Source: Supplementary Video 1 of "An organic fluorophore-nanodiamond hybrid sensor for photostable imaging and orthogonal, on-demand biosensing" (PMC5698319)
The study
The authors attach an organic dye that reports hydrogen peroxide (green emission) to nanodiamonds of about 120 nm average diameter containing nitrogen-vacancy centres (far-red emission). They test this hybrid particle, called PNS, in solution and in cultured mouse macrophages.

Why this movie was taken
It is the long-term live imaging test. Bone marrow cells from C57BL/6J mice were differentiated into macrophages over 7 days, then polarised to the M1 state with lipopolysaccharide and interferon-gamma. After 35 h of polarisation they were given PNS (10 µg/mL) for 1 h, washed, and filmed by confocal microscopy at 37 °C with a 63x magnification setting. Grey appears to be the brightfield image; red is the nanodiamond emission (excitation 560 nm, emission about 700 nm). The green dye is not shown. Single panel, 80 frames, about 10 min apart, about 13.5 h in total. No clock or scale bar is printed.

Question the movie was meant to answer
How do the red nanodiamond signal, its position and the macrophages behave during many hours of repeated imaging?

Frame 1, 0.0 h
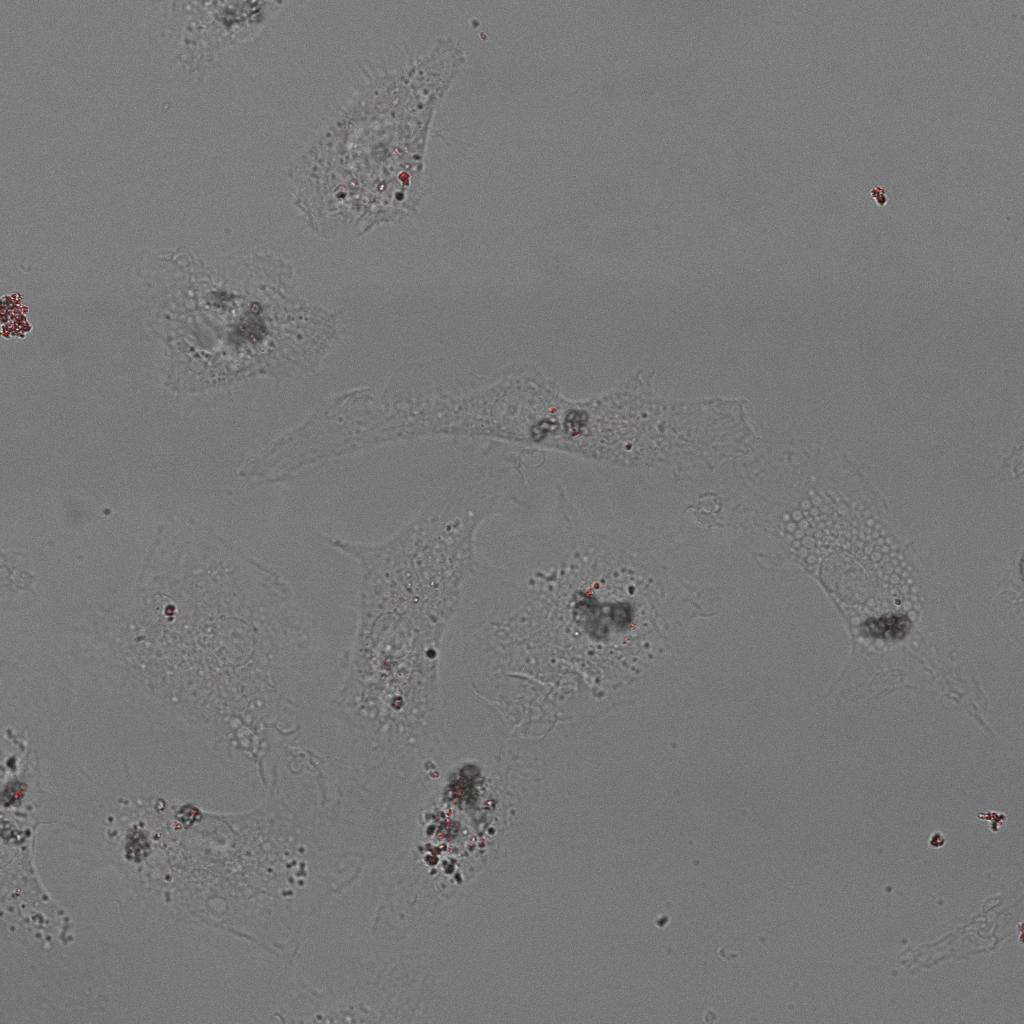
These are bone marrow-derived macrophages driven to the inflammatory M1 state by lipopolysaccharide and interferon-gamma. Macrophages normally crawl on actin-rich lamellipodia, engulf particles and pass them through endosomes and phagosomes toward lysosomes. M1 cells are also known to make reactive oxygen species, the chemistry PNS is meant to sense. The dye is not shown here, so the movie cannot report peroxide; it follows only the carrier. Nitrogen-vacancy emission comes from defects in the diamond lattice and generally resists bleaching, so lost signal would more likely mean movement out of focus, export or dispersal.

After the one-hour feed, the macrophages are attached and well spread, with thin ruffled margins, drawn-out tails and, in several, visible nuclei, so most look viable. Uptake is uneven: most carry a few nanodiamond spots, often near the nucleus, while one granular cell in the lower centre holds many. These spots probably sit in endosomes or phagosomes, though one plane cannot exclude surface binding. Dark bodies with little emission may be engulfed debris or out-of-focus aggregates. One cell is packed with clear round vesicles around its nucleus, perhaps swollen endosomes or lipid droplets. Nanodiamond clusters also remain on bare substrate, available for later capture and useful as cell-free references for signal stability.

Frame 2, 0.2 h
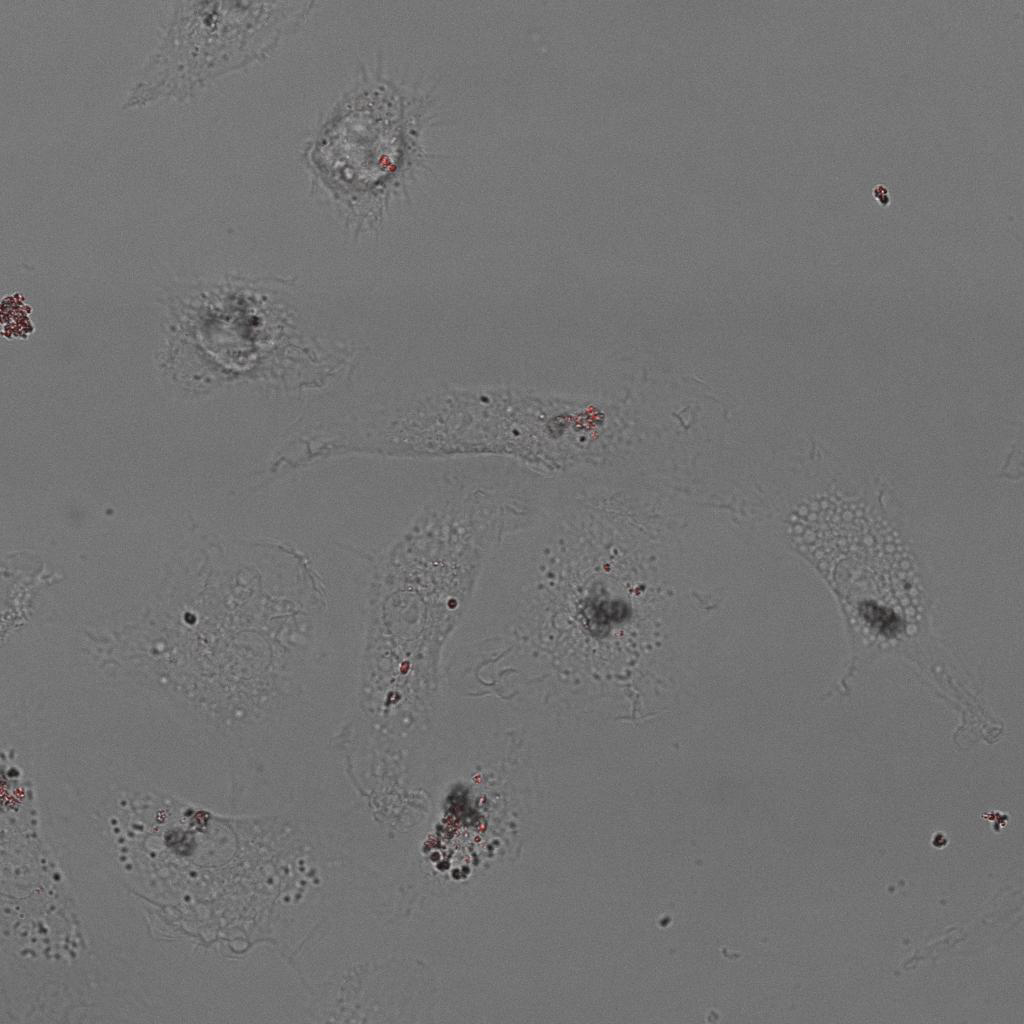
The macrophages are actively remodelling their shape, which fits protrusion by actin assembly at some edges and actomyosin contraction with loss of adhesion at others. The uppermost cell has withdrawn its broad body and pointed extension into a compact form, leaving fine retraction fibres where the membrane probably remains anchored. Its neighbour below has also pulled in. Meanwhile, the elongated cell beside the central one has lost its side spike and pushed a ruffled lobe toward the granular cell, and the vacuolated cell has lengthened its tail process. Ten minutes cannot show whether the rounding is normal crawling or stress.

The nanodiamonds stay with their cells and shift within the cytoplasm, as cargo in moving vesicles would. In the long cell more emission now gathers beside its dark inclusion, while a dark body in the elongated cell gains signal and one in the left-hand cell loses it. Stationary cell-free clusters still emit but have dimmed by about 13–31%, so opposite changes in cells more likely reflect vesicles and the focal plane moving than new uptake.

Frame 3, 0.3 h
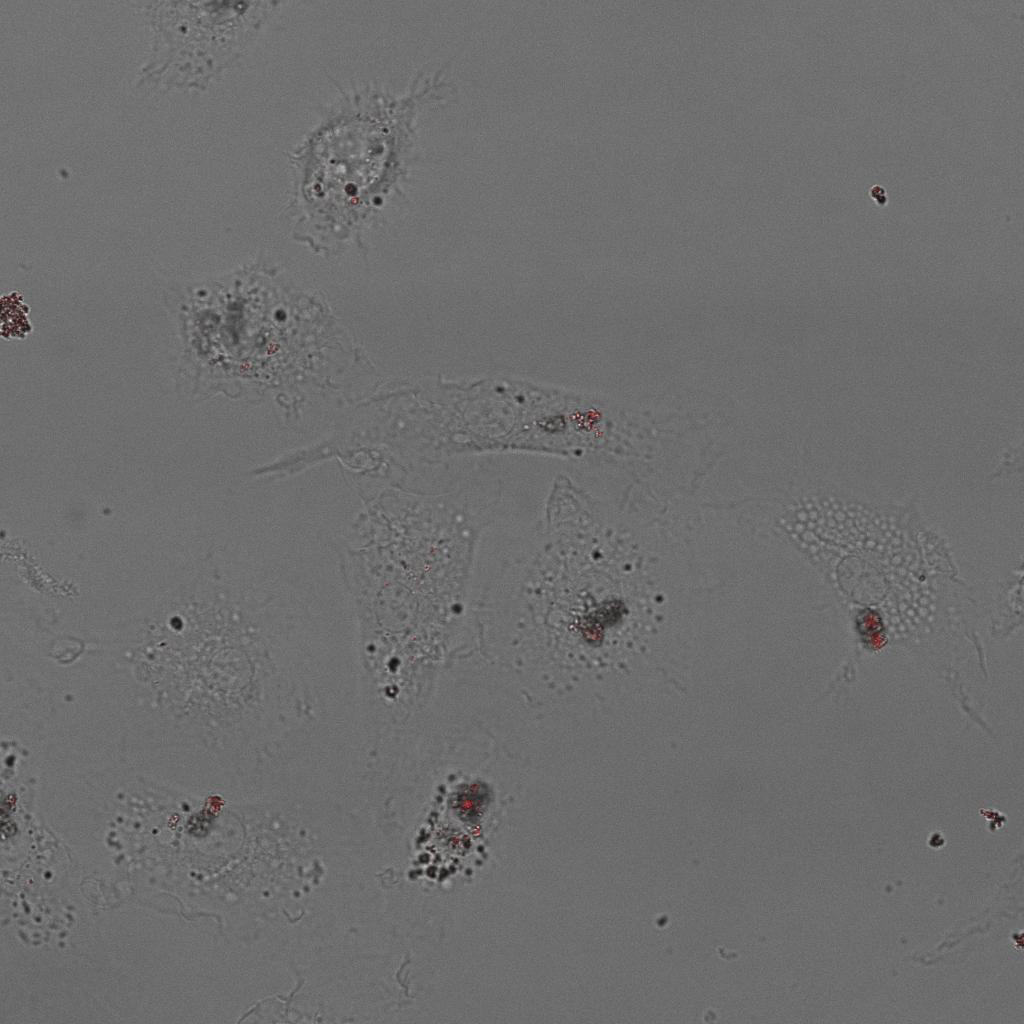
The macrophages are reversing protrusions and retractions within ten minutes, as expected when actin assembly and contraction compete around the cell edge. The rounded upper cell has flattened again and extended a ruffled process, and its neighbour has spread sideways, so their earlier rounding looks more like crawling than irreversible stress. The central cell has put out a pointed lobe toward the long cell, while the elongated cell beside it has withdrawn its lobe facing the granular cell and become shorter and broader.

Dark bodies beside the nucleus of the vacuolated cell and in the central and granular cells now emit strongly. This favours nanodiamond aggregates over plain debris, probably collected in phagosomes or lysosomes. Meanwhile, dark spots in the elongated cell have lost their emission, and stationary cell-free clusters have dimmed further. Such opposite changes suggest vesicles moving or rotating through a thin optical section, with the plane itself probably shifting off the substrate, rather than new uptake or bleaching.

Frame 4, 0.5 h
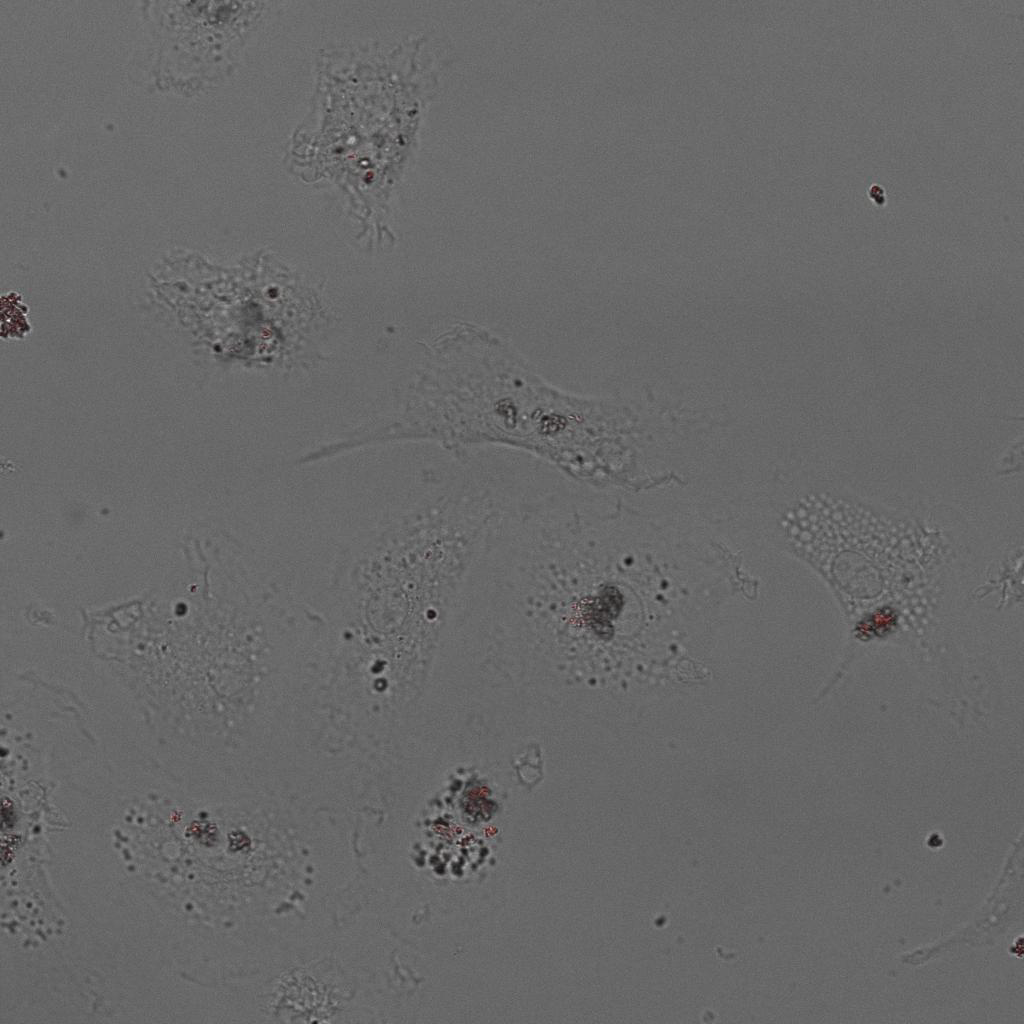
The macrophages keep switching their leading edges, probably as Rac-driven actin assembly shifts around the cortex. The long cell spreads a broad ruffled sheet above its tail while the tail tip shortens. The central cell replaces its upward point with ruffles facing the vacuolated cell and lower down. The left-hand cell swaps its thin, knob-ended process for a wide lamella. The vacuolated cell has pulled in its spread-out side and narrows to one tail, with its nanodiamond aggregate at the base.

In the long cell, two dark bodies now flank the nucleus, with little emission. They are probably the earlier pair of inclusion and bright cluster, shifted together toward the tail. A body that stays visible while its emission falls argues against export and suggests it left the thin confocal plane.

One bright cell-free cluster at lower right has vanished. Its smaller neighbour, which emitted at the start, stays in place but has gone dark, which again points to focus. The adjacent macrophage has moved closer and may have captured the missing cluster, but it already carried an emitting cluster at the field edge, so detachment is equally possible.

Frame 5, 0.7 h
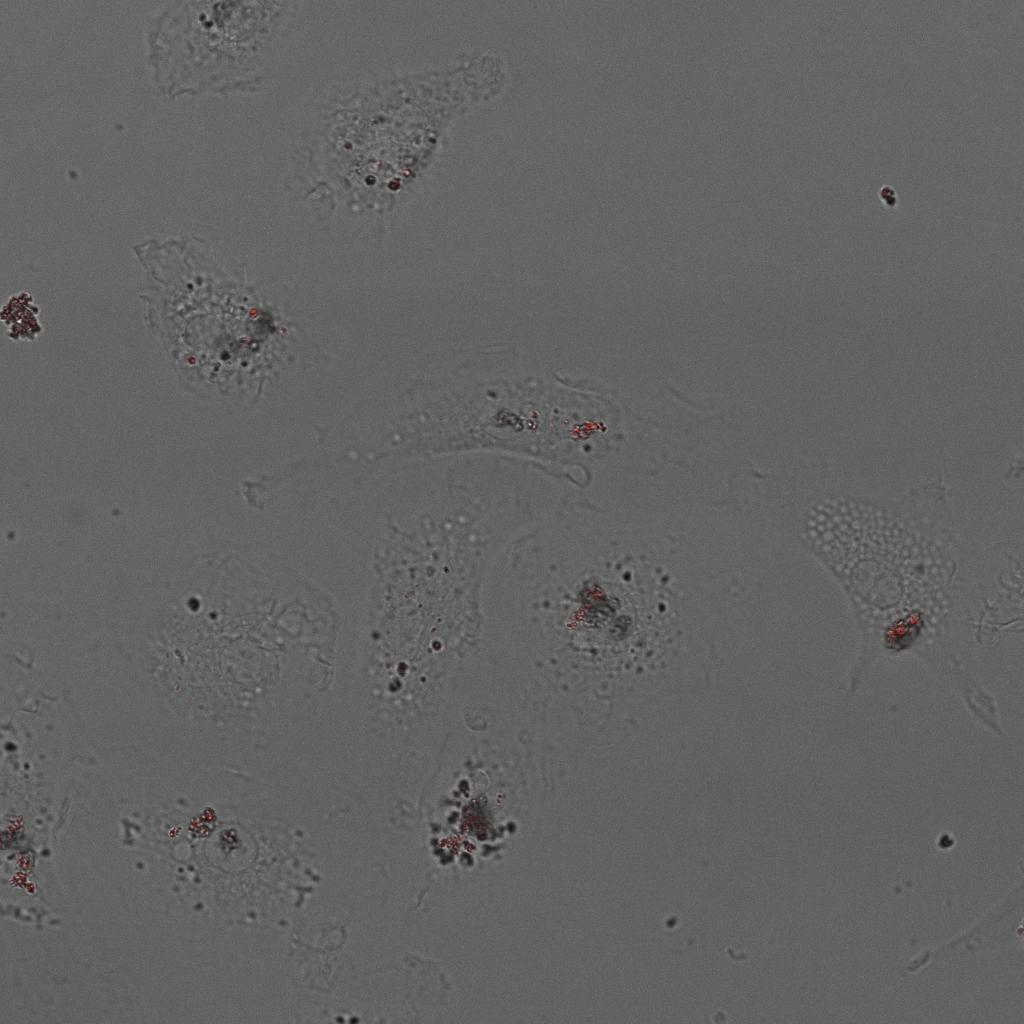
The macrophages are repolarising rather than migrating steadily: the left-hand cell withdraws its lamella and builds a broad ruffled one on the opposite side, facing the elongated cell. The uppermost cell pulls in its lower tail and extends a blunt process the other way, probably by actin assembly in front and contraction behind. The long cell lengthens its tail and flattens its upper ruffle. The vacuolated cell, down to one tail before, now seems to have a second process ending in a spindle-shaped tip.

In the long cell, the two dark bodies have moved apart, and the one farther from the tail emits strongly again. This supports the earlier reading that its nanodiamonds had left the focal plane, not bleached or been exported. The central cell's aggregate has reshaped into lobes of unequal emission, which fits clustered vesicles rotating or rearranging. In the lower-left cell, one dark body overlaps the nuclear outline, more likely above or below the nucleus than inside it.

Stationary cell-free clusters have now lost roughly half of their starting emission while their dark outlines remain. Because this cell's cargo brightens as they dim, the plane has probably risen from the substrate into the cells.

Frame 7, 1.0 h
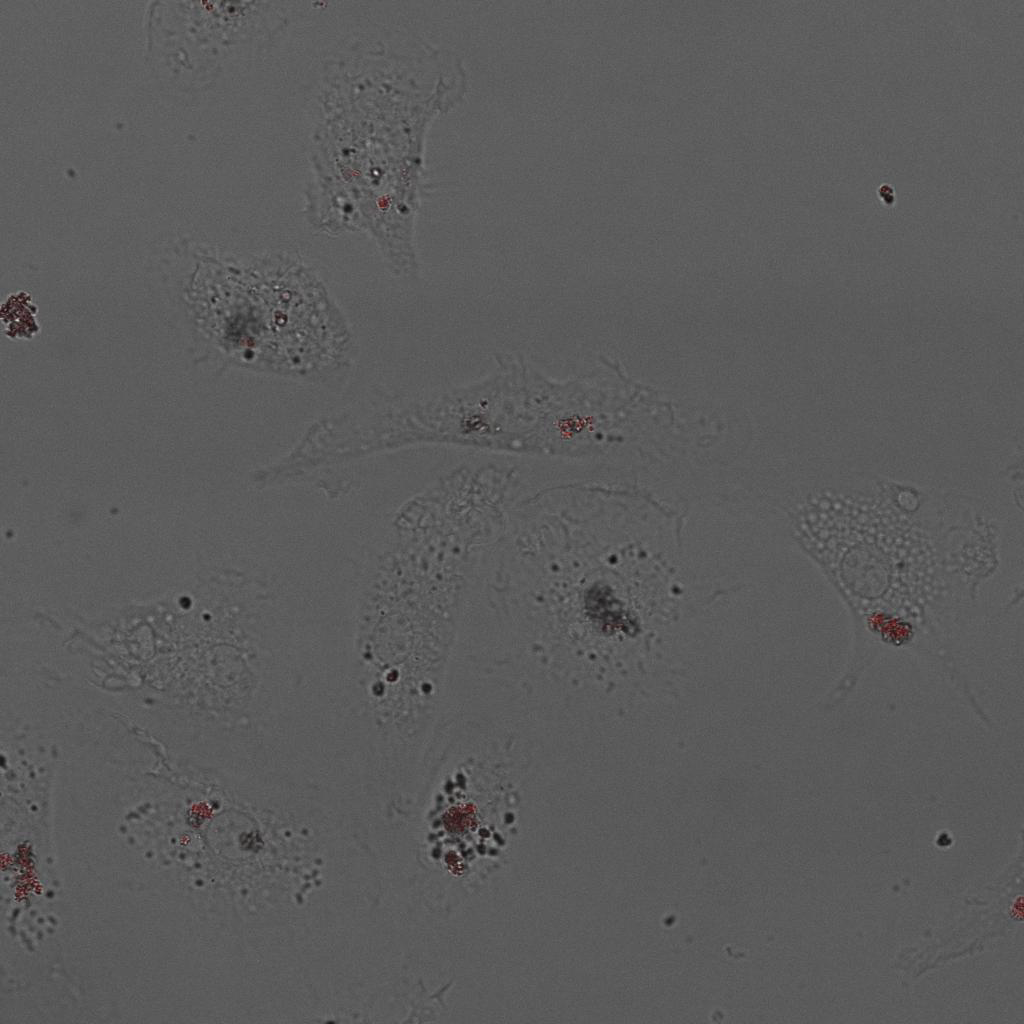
The macrophages continue to crawl by cycles of contraction and renewed protrusion. The uppermost cell pulled into a compact body with retraction fibres, then stretched out at both ends within ten minutes. The left-hand cell lost its new lamella first, then ruffled on the opposite side, so that polarity lasted only minutes. The central cell has spread a broad, arc-edged sheet, and the elongated cell pushes ruffles toward the long cell.

Below the uppermost cell, the neighbour's body moved toward the long cell while its dark aggregate barely moved, leaving that cargo behind its centre.

In the lower-left cell, the body overlapping the nucleus emitted briefly, then dimmed as it shifted across the nuclear outline. It is therefore probably nanodiamond passing above or below the nucleus. The central cell's aggregate also dimmed while staying visible, again favouring defocus over export. Over the field, emission rises about 1.8-fold while cell-free clusters stay near half of their starting level, so the plane now samples more cell-held cargo.

The lower-right macrophage shows a bright cluster again at the field edge. It carried one there before the free cluster vanished, so this does not show capture.

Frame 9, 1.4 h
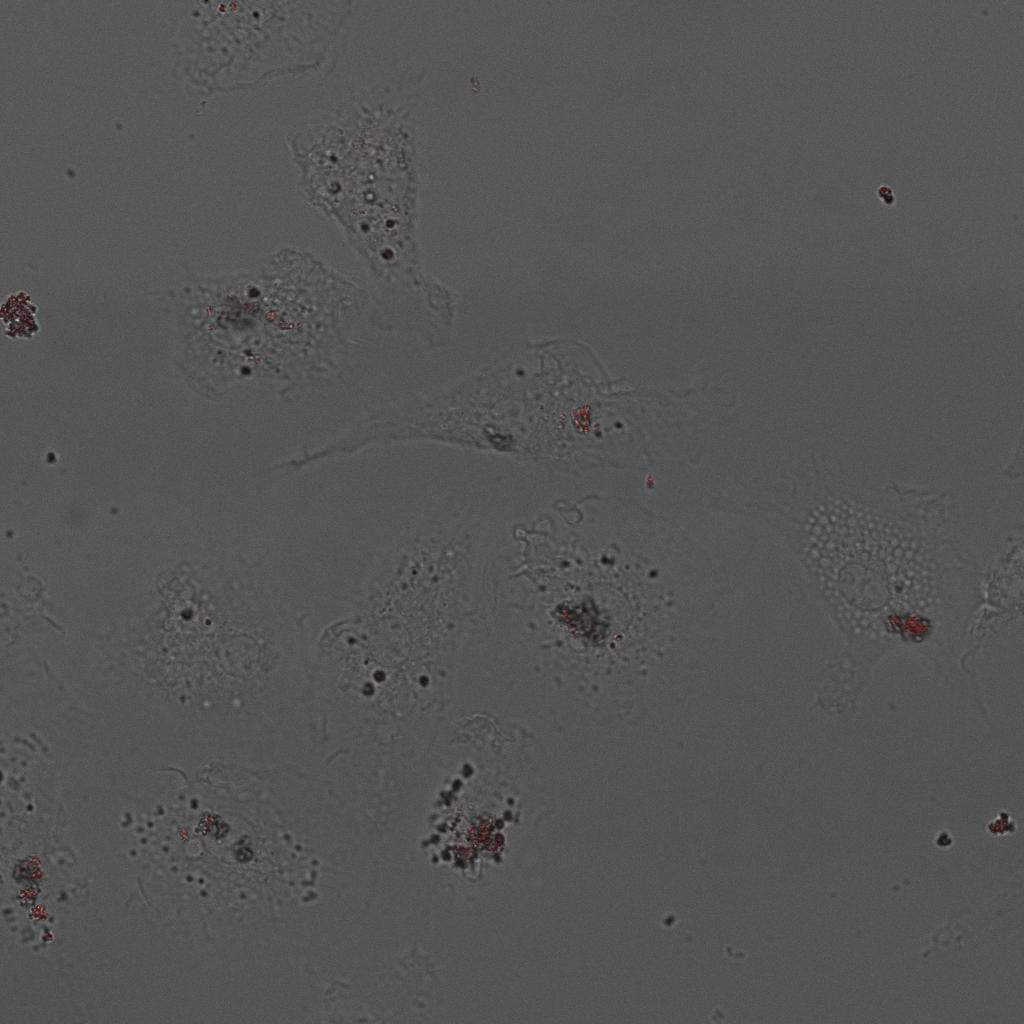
The macrophages keep relocating their protrusions without committing to a direction, probably as actin-rich fronts collapse and reform. The elongated cell withdraws its ruffles facing the long cell, then spreads an arc-edged lamella on the opposite side. The uppermost cell rounds up again with retraction fibres, then stretches into a tapered shape with a new process. Repeated recovery argues against lasting injury.

The long cell's cluster nearly stops emitting, then brightens again while remaining visible throughout. That reversibility rules out bleaching as the main cause and fits movement through focus. In the granular cell, two separate nanodiamond patches come together and stay close, consistent with vesicles gathering, though fusion cannot be resolved. The vacuolated cell's aggregate turns and shifts sideways within the cytoplasm.

The lower-right macrophage no longer shows its cluster, while a bright one now lies on seemingly bare substrate nearby. Release, a different cluster, or a cell too thin to see are all possible, so stable capture there remains unproven.

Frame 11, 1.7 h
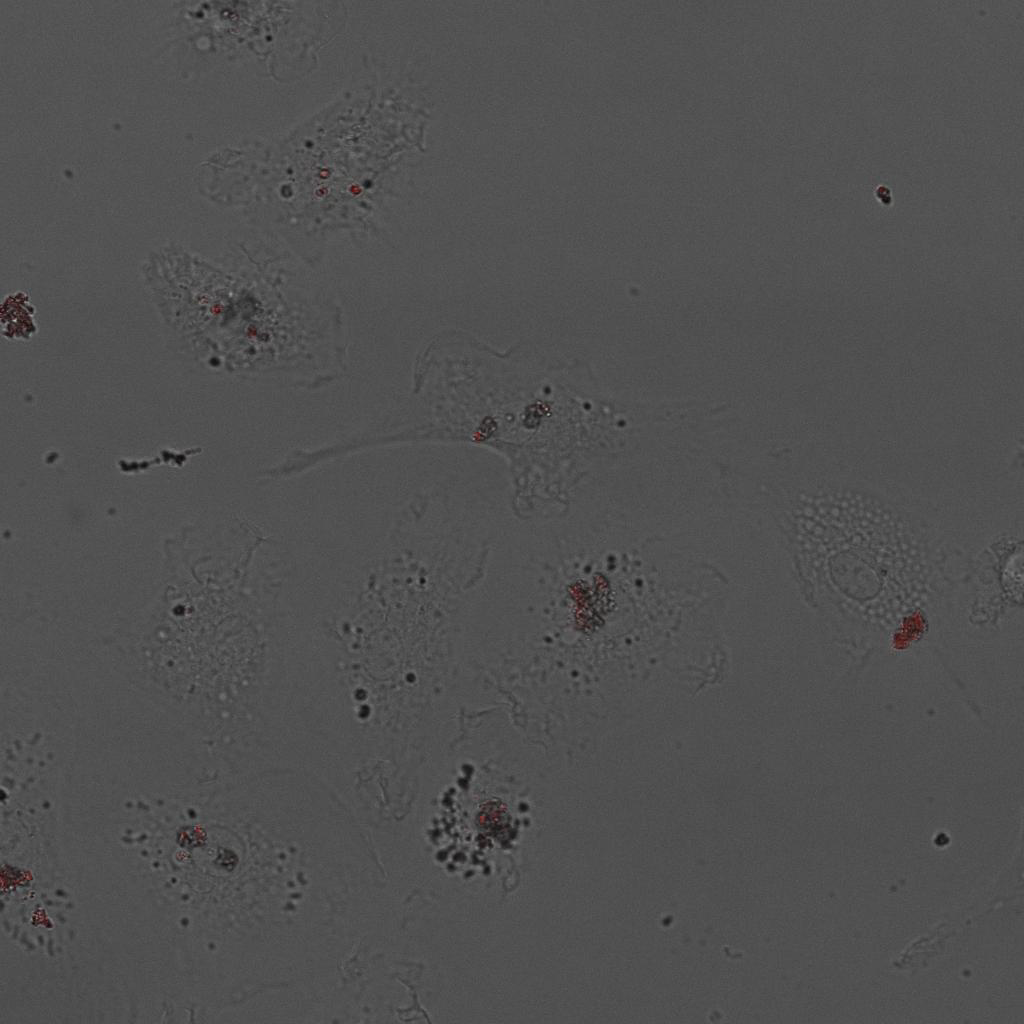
The macrophages keep trading one front for another, probably as local actin assembly outcompetes contraction at new sites. The uppermost cell pulls in its tail and compacts, then pushes a ruffled lobe sideways. The long cell first flattens, then raises a broad upper sheet and a new ruffled lobe toward the central cell. The vacuolated cell has retracted its broad process into a smoother oval, leaving a fine fibre and carrying its bright aggregate at the cell margin.

In the long cell, the tail-side body that was nearly dark now emits while its partner dims, so both probably contain nanodiamonds. The central cell's aggregate nearly goes dark and then recovers, again favouring movement through focus over bleaching. The granular cell's patches gather into one mass beside many non-emitting bodies.

The bright lower-right cluster shifts toward the field edge, then disappears, while its dark neighbour stays put. A thin cell may have carried it, or it may have been loose. A new non-emitting chain on bare substrate is probably settled debris.

